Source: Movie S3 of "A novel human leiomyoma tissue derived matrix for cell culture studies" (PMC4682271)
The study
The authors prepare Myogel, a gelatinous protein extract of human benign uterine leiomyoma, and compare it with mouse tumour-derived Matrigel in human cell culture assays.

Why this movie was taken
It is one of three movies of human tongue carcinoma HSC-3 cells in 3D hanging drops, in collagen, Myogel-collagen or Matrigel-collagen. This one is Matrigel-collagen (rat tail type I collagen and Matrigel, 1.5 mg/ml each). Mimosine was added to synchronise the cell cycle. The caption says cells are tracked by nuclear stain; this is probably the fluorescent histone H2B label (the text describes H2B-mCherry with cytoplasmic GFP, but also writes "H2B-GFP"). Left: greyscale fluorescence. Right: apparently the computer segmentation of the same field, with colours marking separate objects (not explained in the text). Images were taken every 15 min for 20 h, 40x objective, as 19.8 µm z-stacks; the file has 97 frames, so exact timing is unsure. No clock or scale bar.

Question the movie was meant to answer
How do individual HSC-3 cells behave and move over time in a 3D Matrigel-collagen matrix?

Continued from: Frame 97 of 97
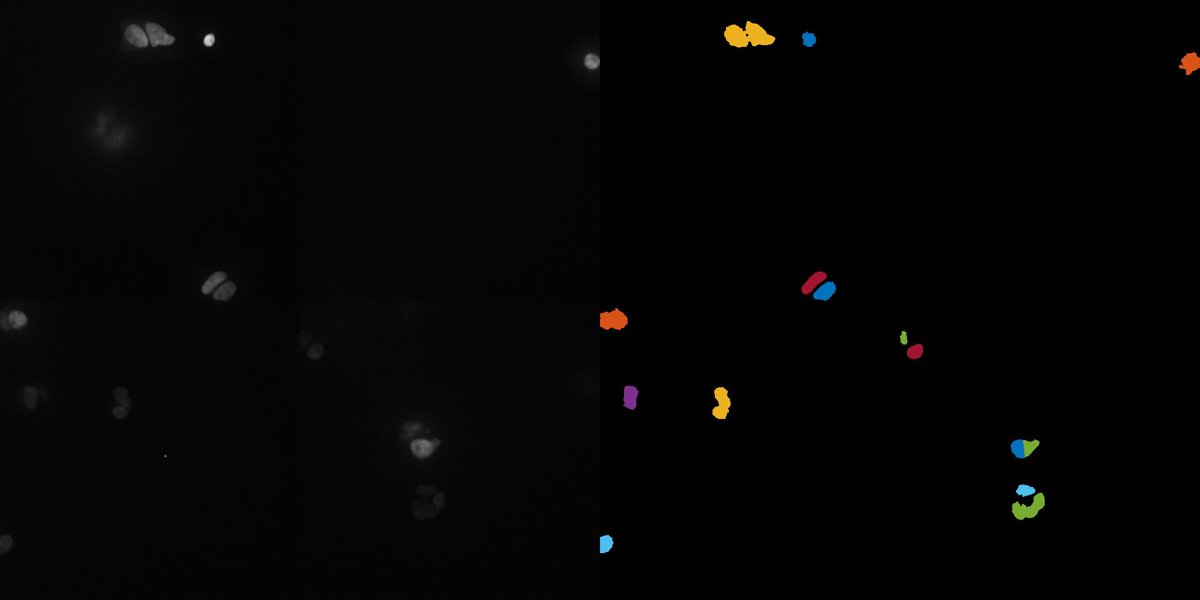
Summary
HSC-3 cells in Matrigel-collagen turned in place as small groups and multiplied mainly by dividing within them. Times assume 15-minute intervals; a 20 h total would make them about one-sixth shorter. Three cells entered mitosis almost together at about 0.75 to 1.5 h. At least two gave daughter pairs, which stayed attached and turned; the third left mitosis with lobed, irregular nuclei. A cell at the field edge probably divided near 8.5 to 9.5 h. The bright doublet rotated throughout, at times a quarter turn per frame, later tumbling through depth about every 1.5 h. Actomyosin and integrin traction probably drive this, but neither is labelled. Both cells of the second doublet divided at about 15 to 18 h, giving four nuclei, and one central cell divided near 16.75 h. The first daughter pair divided again at about 20 to 22.5 h, and a faint upper pair probably did too. Around 17 to 21 h two neighbouring upper pairs merged. A small lumpy nucleus fragmented, probably through apoptosis. Nuclei sharpened at one side while the bright doublet blurred, which fits a changing imaged depth better than migration.

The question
The movie answers partly. In Matrigel-collagen, HSC-3 cells mostly stay put, rotating with close neighbours and dividing rather than invading alone. Frames 1 to 7 and 40 to 43 show the bright nucleus circling its partner; frames 7, 68, 85 and 91 show anaphases. Most position change is shared by many nuclei, so it is probably gel or stage drift; the clearest relative movement is about one nuclear diameter, as one upper nucleus joins its neighbours (frames 69 to 71). No nucleus visibly leaves to invade. Individual tracks are unreliable because segmentation merges overlapping nuclei and reassigns identities, and the stack is shallow. Protrusions and matrix are invisible. In the companion collagen and Myogel-collagen movies, sister nuclei also change places after division, so pair turning is not specific to this matrix; whether its rate differs was not measured.

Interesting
First, daughter cells stay together and turn. These carcinoma cells may keep cohesion and shared polarity; because pairs also turn in collagen alone, added laminin is not obviously required. I am confident of turning, less of its direction, since steps of a quarter turn or more per frame are easily aliased, or of its cause. Membrane and Golgi labels with faster, deeper stacks, plus blebbistatin or blocking β1-integrin or E-cadherin, would test this.

Second, mitoses come in an early cluster, and the lowest cell's daughters divide again 78 and 84 frames after its own anaphase (frames 7, 85 and 91). This fits cells released from mimosine, with a cycle of roughly 16 to 21 h, but few cells were followed. A FUCCI reporter, with and without mimosine, would settle it.

Third, some mitoses look faulty. One upper cell condensed (frames 6 to 8) without a clear anaphase and left lobed nuclei, and stray chromatin clumps surrounded the second doublet's plates (frames 64 to 66). This could be chromosome mis-segregation, mimosine damage, or ordinary division seen end-on, so my confidence is low. Kinetochore and DNA-damage labels with one-minute imaging would distinguish these.

